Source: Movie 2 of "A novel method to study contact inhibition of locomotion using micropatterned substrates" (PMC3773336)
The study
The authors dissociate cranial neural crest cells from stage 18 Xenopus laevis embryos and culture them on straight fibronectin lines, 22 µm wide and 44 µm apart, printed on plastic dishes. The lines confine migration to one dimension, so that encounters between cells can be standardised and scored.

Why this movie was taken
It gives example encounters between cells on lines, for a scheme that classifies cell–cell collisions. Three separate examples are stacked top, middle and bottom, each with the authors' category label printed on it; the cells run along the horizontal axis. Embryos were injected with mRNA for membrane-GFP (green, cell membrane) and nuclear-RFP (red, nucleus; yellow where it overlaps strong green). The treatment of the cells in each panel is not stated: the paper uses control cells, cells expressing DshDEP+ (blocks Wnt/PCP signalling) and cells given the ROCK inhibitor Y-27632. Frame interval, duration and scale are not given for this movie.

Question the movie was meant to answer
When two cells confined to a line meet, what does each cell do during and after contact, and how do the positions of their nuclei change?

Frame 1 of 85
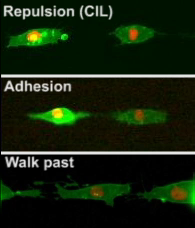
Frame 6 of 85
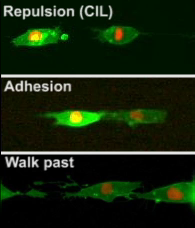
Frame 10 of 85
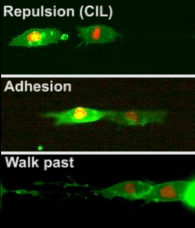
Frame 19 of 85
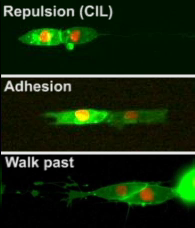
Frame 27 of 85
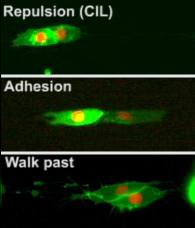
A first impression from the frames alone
The partner's front collapses when it reaches the rounded body, before the cell bodies visibly touch. Seen: at frame 10 the partner leads with fine protrusions. At frame 15 the rounded body lies in the narrow gap, apparently touching or nearly touching both cells; the partner's front is now smooth and bright spots appear just inside that edge. The flat interface is visible only at frame 19. Inference: membrane released or held by the first cell could carry cadherin or other surface ligands, so the partner's first contact signal could come from this body. The spots could be membrane taken up from it, or the partner's own endocytosis as the front collapses. Established: CIL is usually attributed to direct cell–cell contact, though a dim process below detection could also supply that here.

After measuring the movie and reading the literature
Cell's front smooths beside debris; contact not excluded
In one filmed encounter, a crawling neural crest cell loses most of its fine front spikes in the single image where it reaches a small round membrane body and comes within a few pixels of its neighbour, so the movie cannot say whether the body or the neighbour, if either, was the cause.

The evidence is one encounter, one transition and one smooth-front image, and the tests that would assign cause (two-colour membranes, faster imaging, isolated bodies offered to cells) cannot be run on these files.

When two neural crest cells meet head-on they withdraw their front protrusions, repolarise and leave. In the repulsion pair a small round membrane-GFP body lies between the cells. The first reader proposed that the partner's front collapses on reaching it, before the cells touch. The 85 frames hold only 20 distinct images.

Seen: the partner's fine front protrusions fall from 41 pixels at frame 10 to 3-10 at frame 14, the range depending on where the mask is cut. The earlier images held 20 and 28. The body abuts both cells at frame 14.

Not established: a gap between the cells. Partner-side signal reaches over the body, above the halo estimated from the mirror row, and the remaining gap measures 0-7 pixels depending on settings. The front is not halted either; it moves 12 pixels further in that step, though more slowly than the 19 before, and the interface follows. Bright spots of 137-152 grey levels already lie near the front at frame 6 and brighten later. The body's signal does not fall and it ends off to the side.

Against my own reading: stricter settings leave a gap; the body touches the partner in the only smooth image; and the apparent matching response of the first cell does not survive a fair mask. Spontaneous smoothing is also uncommon: in Movie 1, 5 of 52 cell-steps show a 75% drop, two of them before collision with a clear gap. Single crest cells nearly stop when tumbling, and this one did not.

The source paper reports leading-edge collapse at contact (Fig. 3n) and prints this pair, body included, in Fig. 4b(i), without frame 14 and without comment on the body. Figs 1 and 2 do not show the pair. Later work reports protrusion collapse on collision. Chick crest cells release and take up migrasomes, but I found no report of a vesicle triggering contact inhibition.

My reading, as inference: ordinary contact or near-contact around a bystander body (about 60%), then spontaneous protrusion change (20%), a signalling body (about 10% as a rival; 7% for the strict pre-contact version), or largely a masking effect (10%). For this one pair the observation is partly right and the proposed cause untested.

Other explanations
1. Spontaneous loss of fine protrusions. About 20%. For: Movie 1 shows 2 pre-collision drops of 75% or more with a clear gap; the paper measures run and tumble phases in single cells (Fig. 2g). Against: only 5 of 52 cell-steps drop by 75% or more; Theveneau 2010 says single tumbling cells almost stop, whereas this cell moves 14 px. (Correction: the 'collapse while moving forward' in that paper concerns cells pulled by a group, a check.)
2. The body's surface ligands trigger the collapse before cell contact. About 10%. For: coincidence in 1 of 1 image; body abuts the partner. Against: direct contact not excluded in that image; the partner goes on to the interface. Weak: Xenopus crest groups ignore PBS-soaked beads that they push, but those carry no cell ligands.
3. Uptake of membrane from the body gives the spots. About 5%, separate from the front question. For: they brighten from 145 to 201-209; chick crest cells take up migrasomes. Against: spots pre-exist and body signal does not fall. Own vesicles crowding in a compacting front (nucleus-front 18.4 to 16.2 px) fits better, untested.
4. Masking or display artefact. About 10%: part of the fall in count depends on the cut (3-10 px), though the spiky-to-smooth change is visible by eye.
5. Body still attached to the first cell as a bleb: touching it would itself be cell contact. Open; it sits beside that cell to frame 14 and leaves by frame 27.

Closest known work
NEAREST OPENED: PMC3773336 (source, whole text): same pair, leading protrusion collapses at contact; does not discuss the body. Left as new: only the untested idea that the body acts first.
PMC5988567 (passages opened): colliding Xenopus crest cells first collapse protrusions toward the contact; no vesicles.
PMC2913244 (passages opened; Theveneau 2010): N-cadherin contact inhibits protrusion and Rac1; single cells nearly stop when tumbling; groups ignore PBS beads. No cell-derived bodies.
PMC4552721 (passages opened): migratory crest cells tend to collapse protrusions on contact; no vesicles.
PMC3877381 (passages opened): cadherin-11 adhesion in CIL; no bodies.
PMC9270958 (passages opened): chick cranial crest cells release exosomes and migrasomes (puncta 0.3-2 um) and take up migrasomes; the body here is larger (about 5 um, inferred), and the passages read do not test CIL by a vesicle.
Abstract only, not opened: PMC4549648 (Sema3A-filled vesicles placed by growth cones).

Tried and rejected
Gap at frame 14: setting-dependent, proves neither gap nor contact. First cell's front response: my first count (23, 12, 13, 2) included the body's edge; redone in a check and withdrawn as support. Partner's frame-14 count: the cut hid a projection; widened to 3-10 px. Movie 1 rate: depends on opening size (at 90% or more: 6, 2 and 2 of 52 for 5, 7 and 9 px). Adhesion and walk-past panels: cells merge under thresholding before usable pre-contact steps, so not used. Spots after frame 14 are contaminated by the neighbour; body signal at frame 23 was cut by the window. Searches for debris, bead or migrasome triggers of CIL found no direct test.

